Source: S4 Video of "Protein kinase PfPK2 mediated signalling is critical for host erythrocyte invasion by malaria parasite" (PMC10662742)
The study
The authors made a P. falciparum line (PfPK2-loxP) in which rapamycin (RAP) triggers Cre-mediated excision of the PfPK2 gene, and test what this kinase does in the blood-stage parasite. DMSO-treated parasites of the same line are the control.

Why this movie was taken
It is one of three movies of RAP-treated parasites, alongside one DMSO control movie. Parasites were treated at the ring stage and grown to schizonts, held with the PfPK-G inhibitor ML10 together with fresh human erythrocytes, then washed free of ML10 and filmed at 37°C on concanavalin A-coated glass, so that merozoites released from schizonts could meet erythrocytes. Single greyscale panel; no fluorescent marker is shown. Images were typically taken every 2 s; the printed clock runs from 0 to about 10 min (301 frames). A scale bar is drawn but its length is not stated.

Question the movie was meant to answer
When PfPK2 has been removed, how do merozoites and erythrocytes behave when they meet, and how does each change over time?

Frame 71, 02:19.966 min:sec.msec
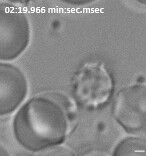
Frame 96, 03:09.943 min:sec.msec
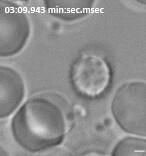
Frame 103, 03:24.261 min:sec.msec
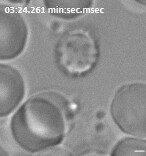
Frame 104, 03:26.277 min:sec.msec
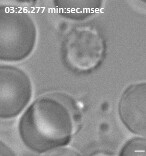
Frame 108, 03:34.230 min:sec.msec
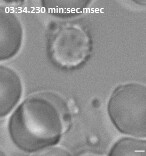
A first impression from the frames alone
Near-synchronous crenation, opposite fates: one host cell recovers, the other stays spiked. Seen: both cells crenate within about 12 s of each other. The notched cell loses its spicules by about 1:54 and is round by 2:34-2:44; the central cell is still spiked at 10:00. Established: lasting echinocytosis is reported when rhoptry discharge occurs but AMA1-RON2 junction formation is blocked (PMC4344246). Inference: the same merozoite brood may have produced one completed or resealed event and one aborted event that left the host membrane leaking. Duration of crenation could then report invasion outcome cell by cell. Excision in these parasites is unverified, and this is one pair of cells.

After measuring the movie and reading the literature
Two attacked red cells: only one recovers shape
Beside one burst malaria-infected cell, two red cells turned spiky within seconds of each other and only one smoothed out again; why they differed cannot be told from this one pair.

Not testable here: whether either cell was truly entered, whether a membrane leaked or resealed, and whether this schizont had lost PfPK2. There is one greyscale panel and no marker or depth.

The observation is real, in 2 cells at 1 rupture. The notched right-hand cell crenates from about 1:10-1:22 and the central cell from about 1:22-1:30. The right cell is round by 2:34-2:42; the central cell is still spiked at 10:00. Surface texture shows the same split: 12.0 falling to about 3 on the right, 2.2 rising to 14.3 and then staying at 7-11 in the centre, though the intended bystander control was spoiled by drifting edges. There are no duplicate frames, and the largest jumps come after recovery.

The explanation, one completed and one aborted event, cannot be decided. The right cell looks invaded: a round body sits in the notch, the membrane folds sharply at frames 24-26, and a ring-like body is seen after recovery. The body is, however, visible before the fold and weak just after recovery, so its continuity is inferred. The short course matches the 1 invaded DMSO cell. In the central cell a faint spot runs from the top rim to the left side before spicules hide it. It might be an entering parasite, but it is weakest (2.1 times background) at the contact frame, signal is present before that contact, other merozoites confuse several frames, and no uncontacted cell was searched in the same way. A merozoite on the cell face explains it at least as well.

The source paper reports the main phenomenon. Fig 4Ad is this central cell, shown as prolonged echinocytosis, and Fig 4C counts normal echinocytosis with invasion and prolonged echinocytosis, both present after RAP. The Discussion raises impaired sealing and notes that a few RAP merozoites invade. Earlier papers give the likely explanation: blocking AMA1-RON2 leaves echinocytes that may not recover in 30 min, and some penetrated cells recover late (PMC4344246); AMA1 loss leaves hosts crenated, rounded and finally lysed (PMC7723409).

What remains is small: the published cell has a neighbour, hit by the same brood, that crenated almost together with it and recovered. This pairing is seen in 0 of 3 other movies. Depth-resolved movies with a parasite label and a host leakage dye, scored over many pairs, would test whether lasting crenation follows failed entry or failed sealing.

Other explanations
1. Central cell never entered; the faint spot is a merozoite on its upper or lower face (about 45%). For: authors classify this cell as prolonged echinocytosis, not invasion; signal precedes the frame-20 contact; it moves round the cell. Against: free merozoites crossing the same cell are brighter and pass within a few frames.
2. Central cell penetrated or partly penetrated but not sealed (about 35%). For: near-continuous spot from contact to crenation; penetrations with late recovery are known. Against: 2.1 times background at frame 20; lost after frame 45; no null cell tested. The remaining about 20% is other or undecidable.
3. Number of contacts or amount of rhoptry material, not entry outcome, sets duration (about 25%, can coexist with 1 or 2). For: Weiss et al. propose surface rhoptry deposit slows recovery. Against: the right cell also had many contacts. Contacts were not counted.
4. Excision mosaicism (about 5%). One schizont should have one genotype and one rupture is seen; untestable.
5. Nonspecific crenation from glass or medium (about 4%). For: a DMSO cell enters already crenated. Against: neighbours stay smooth.
6. Focus or drift artefact (below 2%): spicules are seen along the outlines in many focus states.

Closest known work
Nearest: PMC10662742 (source, opened) - same cell and same prolonged-echinocytosis reading. Left as new: only that a neighbouring cell hit by the same brood recovered.
PMC4344246 (opened): same - AMA1-RON2 blockade still allows echinocytosis, often without quick recovery even after 30 min; a few merozoites penetrate, form no ring and the host recovers late, a resealing defect being suspected. Normal echinocytosis there lasts 5-10 min and follows about 73-92% of invasions. Differs - inhibitors on wild-type parasites; no pair from one brood in the passages read.
PMC7723409 (opened): same - AMA1-null merozoites cause extensive echinocytosis, hosts stay rounded then lyse, attributed to a sealing defect. Differs - no lysis seen here in 10 min.
PMC11441699 (opened): same - RON11-deficient merozoites fail to enter yet cause echinocytosis. Differs - gene; no paired cells in the passages read.

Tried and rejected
The S1 crenated cell as a control: enters already crenated. Bystander texture box: contaminated by moving edges. Plain average of frames 36-44 in the central cell: spot not visible, attributed to its movement. Late central cell, frames 274-301: inconclusive because of spicules and focus. DMSO bystander average shows no ring, but only by eye and in part of one cell. Not run: the same spot search in an uncontacted cell, and a count of contacts per cell. First montage script failed on a missing module.

